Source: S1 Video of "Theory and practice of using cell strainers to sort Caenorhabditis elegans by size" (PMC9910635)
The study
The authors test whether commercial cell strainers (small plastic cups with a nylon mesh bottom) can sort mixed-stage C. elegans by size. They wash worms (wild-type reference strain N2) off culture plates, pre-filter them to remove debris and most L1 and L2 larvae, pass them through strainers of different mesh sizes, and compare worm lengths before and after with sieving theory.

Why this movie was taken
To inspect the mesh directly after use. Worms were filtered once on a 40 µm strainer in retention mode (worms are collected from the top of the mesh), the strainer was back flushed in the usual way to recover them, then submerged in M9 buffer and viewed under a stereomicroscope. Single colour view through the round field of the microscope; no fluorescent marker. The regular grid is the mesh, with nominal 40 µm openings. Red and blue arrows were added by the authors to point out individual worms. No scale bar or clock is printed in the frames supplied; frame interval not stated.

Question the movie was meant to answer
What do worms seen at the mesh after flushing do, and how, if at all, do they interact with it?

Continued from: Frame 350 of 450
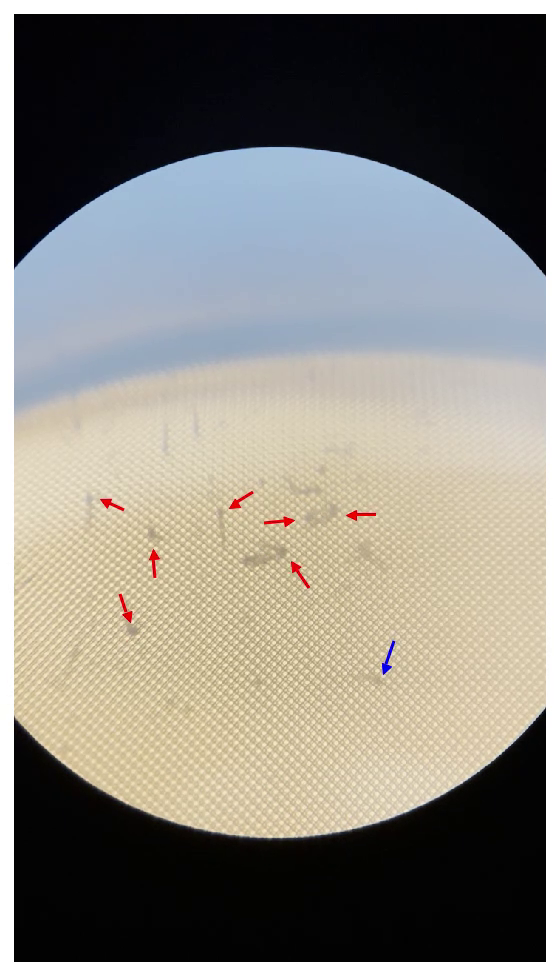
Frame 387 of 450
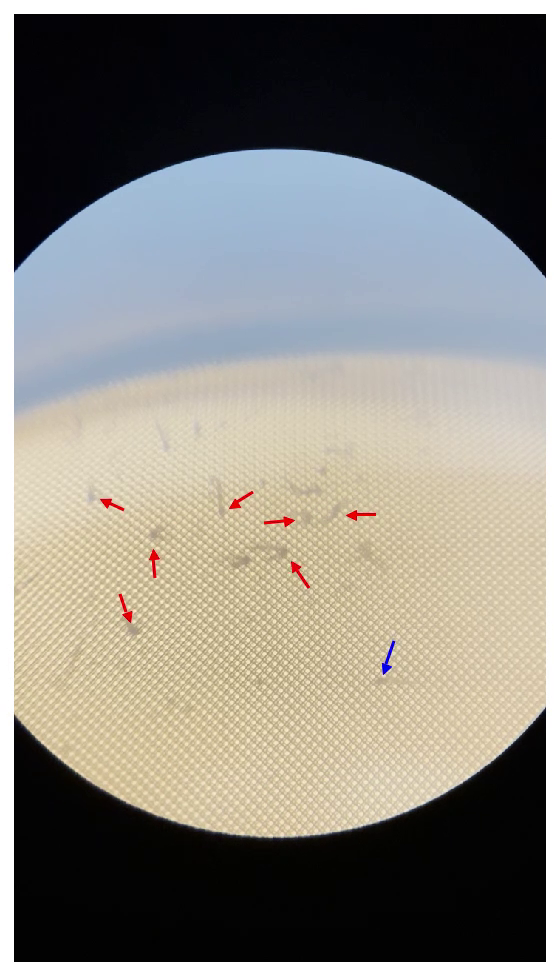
The held worms are still running a swimming-like motor rhythm, with no sign that the mesh is letting go. The worm at the blue arrow reaches to one side of its hinge, then the other, then back in about fifteen frames, matching the pace of the single stroke followed closely earlier. If this is ordinary 30 frame-per-second video, that is roughly two full bending cycles per second, near the known swimming rate of *C. elegans*. The pore thus probably blocks travel without much slowing the motor circuit. Late in the interval this worm lingers on one side for about ten frames before swinging back, so its rhythm is not perfectly regular.

The upper central arrowed worm also flips its body from one side of its site to the other repeatedly, about every fourteen frames, while the lowest one keeps its twelve-frame cycle. The close pair separates, closes into a ring and opens again. The two blurred worms beyond the cluster no longer match: one tilts while the other shortens, which weakens shared flow as the cause of their alignment and favours independent bending. No arrowed worm is freed or passes through.

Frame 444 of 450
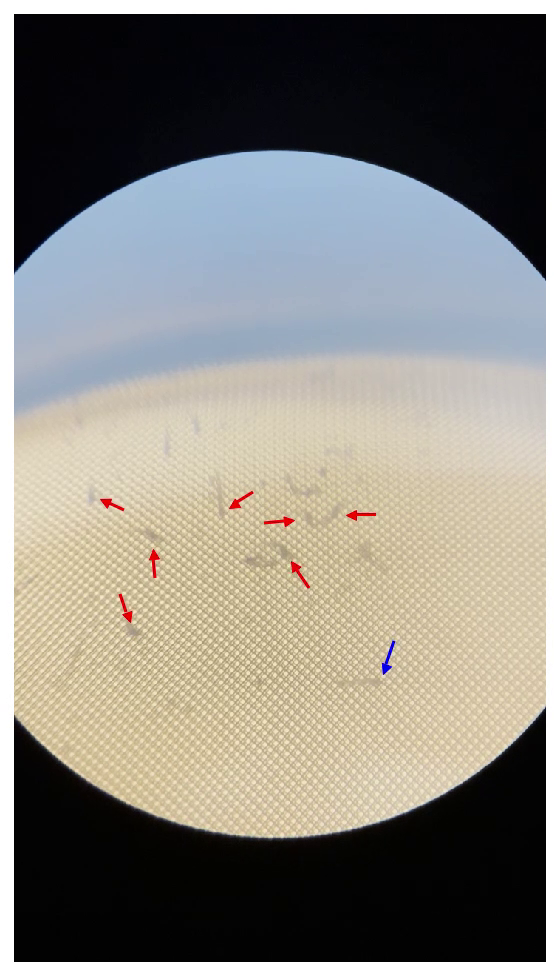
As the movie nears its end, the arrowed worms are still alive and still held: continued bending has freed none of them, and none passes through. The worm at the blue arrow still swings its free body to one side of its hinge and back, ending extended, but less regularly. It now lingers on one side between swings, so a cycle lasts about nineteen to twenty-four frames, compared with about fifteen before. The lowest worm shows no such change: it lengthens from its opening and shortens again five times, still about every twelve frames. The close pair joins, parts and nearly closes into a ring, while the two arrowed worms at the right of the cluster lean together into a shared U. Crowded worms thus touch or nearly touch while bending, but keep separate sites.

The motor rhythm outlasts many failed strokes. The slowing is confined to one worm and lies mainly in its pauses between swings, so it could be fatigue, a change in behaviour or a shift in how the body is held, and the movie cannot separate these. It is also too short to rule out later escape. The one capture seen happened without flushing, so the mesh probably acts as a trap that swimming worms can enter by themselves. Passive sieving theory would miss this, and worms left in the pores could be lost from a sort or carried into the next one.

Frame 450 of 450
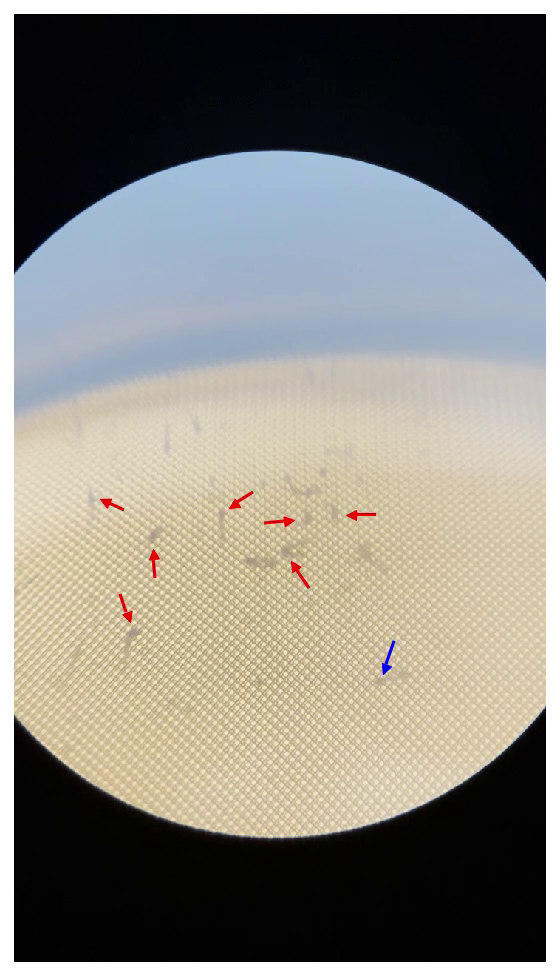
The held worms finish the movie in mid-stroke, still bending and with the mesh grip unbroken. The worm at the blue arrow draws in from one side, fades to a faint spot at its hinge, then reaches out on the opposite side. The swing itself takes about six frames, as quick as earlier ones, but it follows a pause of more than a dozen frames on the first side. Alternation of dorsal and ventral muscle contraction therefore continues with the usual stroke speed, while the delay before each reversal has grown in this worm.

The upper central arrowed worm makes the same kind of crossing about its own site over the same frames, but along a different direction. The lowest worm stays compact at first and extends only near the end, so a common push from the fluid remains unlikely.

The U shared by the two arrowed worms at the right of the cluster breaks into separate short bodies, and the close pair's near-ring opens. Both contacts were therefore transient and did not hold these worms in place. No arrowed worm escapes or passes through before the recording stops.

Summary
Swimming *C. elegans* alternate dorsal and ventral body-wall muscle contraction. When a tapered end probably lodges in a pore, the same bends swing the free body about a fixed point and give no travel. At frame 1, seven arrowed worms remain after back flushing. By frame 58 several bend without leaving their sites, while blurred worms move elsewhere, one of which has left view by frame 108. Another swimmer travels about a body length, coils in place near the mesh from about frame 77, then fixes one end at the blue arrow by about frame 110 and pivots there until frame 450. Frames 284–293 resolve its stroke: the body reaches to one side, fades to a spot mid-swing, reaches to the opposite side, then reverses. This fits tilting out of the mesh plane rather than withdrawal into the pore. Its cycles are slow just after capture (23–43 frames), settle near 15 frames from about frame 200 to 380, then lengthen to 16–24 frames as it lingers between swings. The lowest arrowed worm keeps a 12-frame cycle apart from a pause at about frames 128–156, and the upper central one keeps about 14. These different periods make shared flow an unlikely driver. No arrowed worm escapes or passes through.

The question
The movie answers partly, but strongly on the main point: flushing leaves living worms that actively bend while held at the mesh (frames 58–450), and a free swimmer can become caught without flushing (about frames 105–110). Mesh interaction is therefore partly driven by the worm's own movement, beyond passive sieving by width. The movie does not resolve a body inside a pore, so wedging is inferred from fixed hinges; snagging on a fibre remains possible. It also leaves open which end is held, whether worms could eventually thread through or escape, and how common trapping is. A single strainer with no size measurements cannot show how much this affects sorting.

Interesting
First, the swimmer's arrest suggests that motility itself loads pores. The arrest is clear, but its cause is only probable and rests on one worm. Comparing capture of moving worms with that of size-matched, nearly immobile *unc-54* worms on submerged mesh would test this.

Second, the rhythm persists despite a held end, and in the captured worm it first became faster than its slow, coiling swimming. In other work, the posterior body keeps undulating when the anterior is paralysed, and its frequency can even rise (PMC5780042), so the free segments may run their own rhythm. I am sure of the persistence and of the change in pace, not of the mechanism; the worm may simply have ended a turning manoeuvre. Side-view video at known frame rate, comparing free and clamped worms with calcium imaging of motor neurons, could test it.

Third, no arrowed worm backs out. From other work, anterior touch triggers reversal, and gentle-touch avoidance depends on the MEC-4 channel (PMC7010410), so a head-first worm might be expected to retreat; these worms may be held tail-first, adapted to touch, or simply jammed. This is speculative. High-magnification imaging of the held end, with touch-insensitive *mec-4* worms for comparison, could separate these.

